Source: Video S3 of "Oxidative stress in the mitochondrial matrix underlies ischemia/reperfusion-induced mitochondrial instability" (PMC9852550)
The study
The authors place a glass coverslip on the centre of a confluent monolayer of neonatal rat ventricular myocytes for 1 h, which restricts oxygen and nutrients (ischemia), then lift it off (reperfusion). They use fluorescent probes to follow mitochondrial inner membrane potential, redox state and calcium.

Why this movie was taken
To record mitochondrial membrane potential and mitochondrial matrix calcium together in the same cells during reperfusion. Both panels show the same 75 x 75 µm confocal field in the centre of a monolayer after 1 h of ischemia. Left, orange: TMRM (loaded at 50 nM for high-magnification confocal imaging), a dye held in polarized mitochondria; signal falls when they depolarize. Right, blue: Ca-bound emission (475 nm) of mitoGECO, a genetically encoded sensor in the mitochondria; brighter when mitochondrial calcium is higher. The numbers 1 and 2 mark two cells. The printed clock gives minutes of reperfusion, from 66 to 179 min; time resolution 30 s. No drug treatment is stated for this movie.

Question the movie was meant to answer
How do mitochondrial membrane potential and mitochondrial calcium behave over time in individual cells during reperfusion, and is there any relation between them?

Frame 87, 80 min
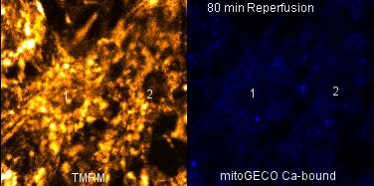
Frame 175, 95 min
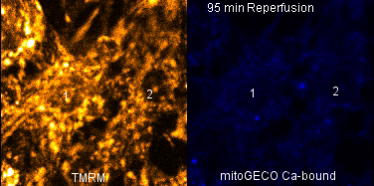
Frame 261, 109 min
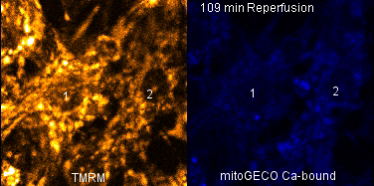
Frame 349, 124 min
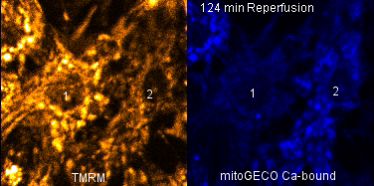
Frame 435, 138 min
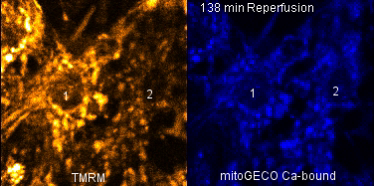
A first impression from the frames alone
Mitochondria flicker in potential at low and at high matrix calcium, with no matching mitoGECO swings. Frames and earlier notes: about fifteen grains in cell 2 lose and regain TMRM in place between 30 s scans while Ca-bound mitoGECO is faint. They continue, no more or less often, while it climbs and after it levels off. Loaded grains swing three- to fourfold in TMRM with nearly constant mitoGECO, so they stay in the optical section. Known: a fully open permeability pore should let matrix calcium out. Inference: the flicker is not triggered by bulk matrix calcium, and each depolarization is too brief or too selective (anion channel, low-conductance opening, transient loss of respiration) to empty the matrix. Slow release from matrix calcium buffers, sensor saturation or a dim sensor could hide small changes.

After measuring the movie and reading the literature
Mitochondria flicker while their calcium stays nearly steady
In one rat heart cell recovering from oxygen loss, single mitochondria repeatedly lose and regain their voltage about equally often before and after they fill with calcium, with calcium-signal changes averaging only about 1 percent, as the source paper already reports and plots.

The question is whether single mitochondria in a reperfused heart cell lose and regain membrane potential independently of matrix calcium. The drug, light-dose and ratiometric tests that a causal answer needs cannot be run on this movie, so only the co-variation of two signals is tested, in 22 grains of one cell.

The observation holds. After drift correction, fast TMRM variation sits in discrete grains, mostly in cell 2, and mitoGECO has no such spots. Potential fell about 5.5 times per 15 min at low calcium, 6.4 during the rise and 4.6 on the plateau. The differences are not significant, but the plateau is lower at every threshold, so a modest decline remains possible. TMRM swung about three- to fourfold while fast mitoGECO variation was no larger than at steady pixels.

'No matching swings' needs narrowing. The mean mitoGECO difference between polarized and depolarized scans was 0.5, 0.2 and 0.8 %, the last just outside the shuffled range. On the plateau 8 of 22 grains were individually above chance and 2 below, by at most 4 to 6 %. Planted 3 % dips were recovered, also after light re-encoding, but not after heavy re-encoding; the file's noise resembles light encoding. A mean dip of 3 % or more is therefore unlikely; a smaller one is not excluded.

The explanation is partly supported. Flicker not set by bulk calcium fits these grains and the paper's calcium-depleted cells. Brevity alone does not explain retained calcium: in 22 depolarized dwells of 2 min or more, mitoGECO ended at 0.93 to 1.39 of its starting value, and one strongly depolarized grain kept 0.98 over 7.5 min (images). Many other dwells were only partial depolarizations. Selective leak or slow calcium exit is inference. The channel is not identified here; the paper favours a ROS-activated anion channel, with cyclosporin A ineffective in its earlier work. Light stress may contribute.

The finding is the paper's own. Figure 6 states it in its title and plots it for single clusters, and the S3 caption names cell 2 as an example of 6C and 6D. Figure 3 links depolarization to matrix oxidation. TMRM flicker recurs in Video S2; its relation to calcium cannot be checked elsewhere.

A weaker lead, that mostly depolarized grains still load calcium, holds in 5 of 8 such grains, but loading increases with polarized fraction and optical overlap could explain it. I score this low: true, bounded, already published.

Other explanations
1. Focus or movement artefact, about 3 %. For: grains are small. Against: mitoGECO at the same spots is steady; steady pixels do not flicker.
2. Sensor saturation on the plateau, about 10 %. For: only the 475 nm channel is in the movie. Against: the published ratio rises further at contracture (Figs 6C, S1C); 3.5 % of grain pixel values are near display saturation. Cannot explain the low-calcium period.
3. mitoGECO from overlapping steady mitochondria, about 15 %. For: only 9 of 22 grains have grain-to-ring contrast above 1.5. Against: those 9 give the same result.
4. Low-conductance or brief permeability pore opening, about 15 %. For: a small pore need not drain calcium fast (low-conductance state described). Against: cyclosporin A reported ineffective in this model.
5. Light stress from imaging, about 20 % as contributor. For: suggested in neonatal myocytes, used in myotubes. Against: GSH ester suppresses flicker, though antioxidants would also blunt light damage. No low-light or unstressed movie is available.
6. Compression hides dips, about 7 %. For: heavy re-encoding hides planted dips of 3 to 5 %. Against: the file's noise looks lightly encoded.

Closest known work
Nearest: PMC9852550 (opened, the source). Same movie, same cell, same claim and mechanism class. What is left as new is only a numerical limit per event and the dwell count.
PMC3981180 (passages): TMRM drops with matrix pH flashes, persisting in permeabilized cells without cytosolic ions; no matrix calcium in passages read.
PMC8278022 (passages): transient depolarization stimulated by matrix alkalinization in isolated mitochondria and H9c2 cells; not reperfusion.
PMC4244163 (passages): TMRM flicker in myotubes reduced by cyclosporin A, read as reversible pore opening; no matrix calcium per flicker in passages read.
PMC6366697 (passages): neonatal rat myocytes in simulated reperfusion; calcium sensor protein retained in flickering mitochondria; no calcium-per-flicker analysis in passages read.
PMC11612481 (passages): pore flicker as a calcium-release route in senescent cells; opposite relation.
PMC3587568 (opened, little of use).

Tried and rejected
Drift, repeated frames, focus and display saturation as causes of the TMRM flicker. Flicker rate rising with calcium: not found at four thresholds. Mean mitoGECO dip of 3 % or more locked to depolarization: not found, with planted dips recovered before and after light encoding. Heavy compression as the reason: disfavoured by noise statistics. Brevity alone: disfavoured by dwells. Two of 24 grains belonged to cell 1 or its edge and were dropped. The first S2 count (613 grains) included dim noisy pixels and was replaced. First registration script failed, redone.

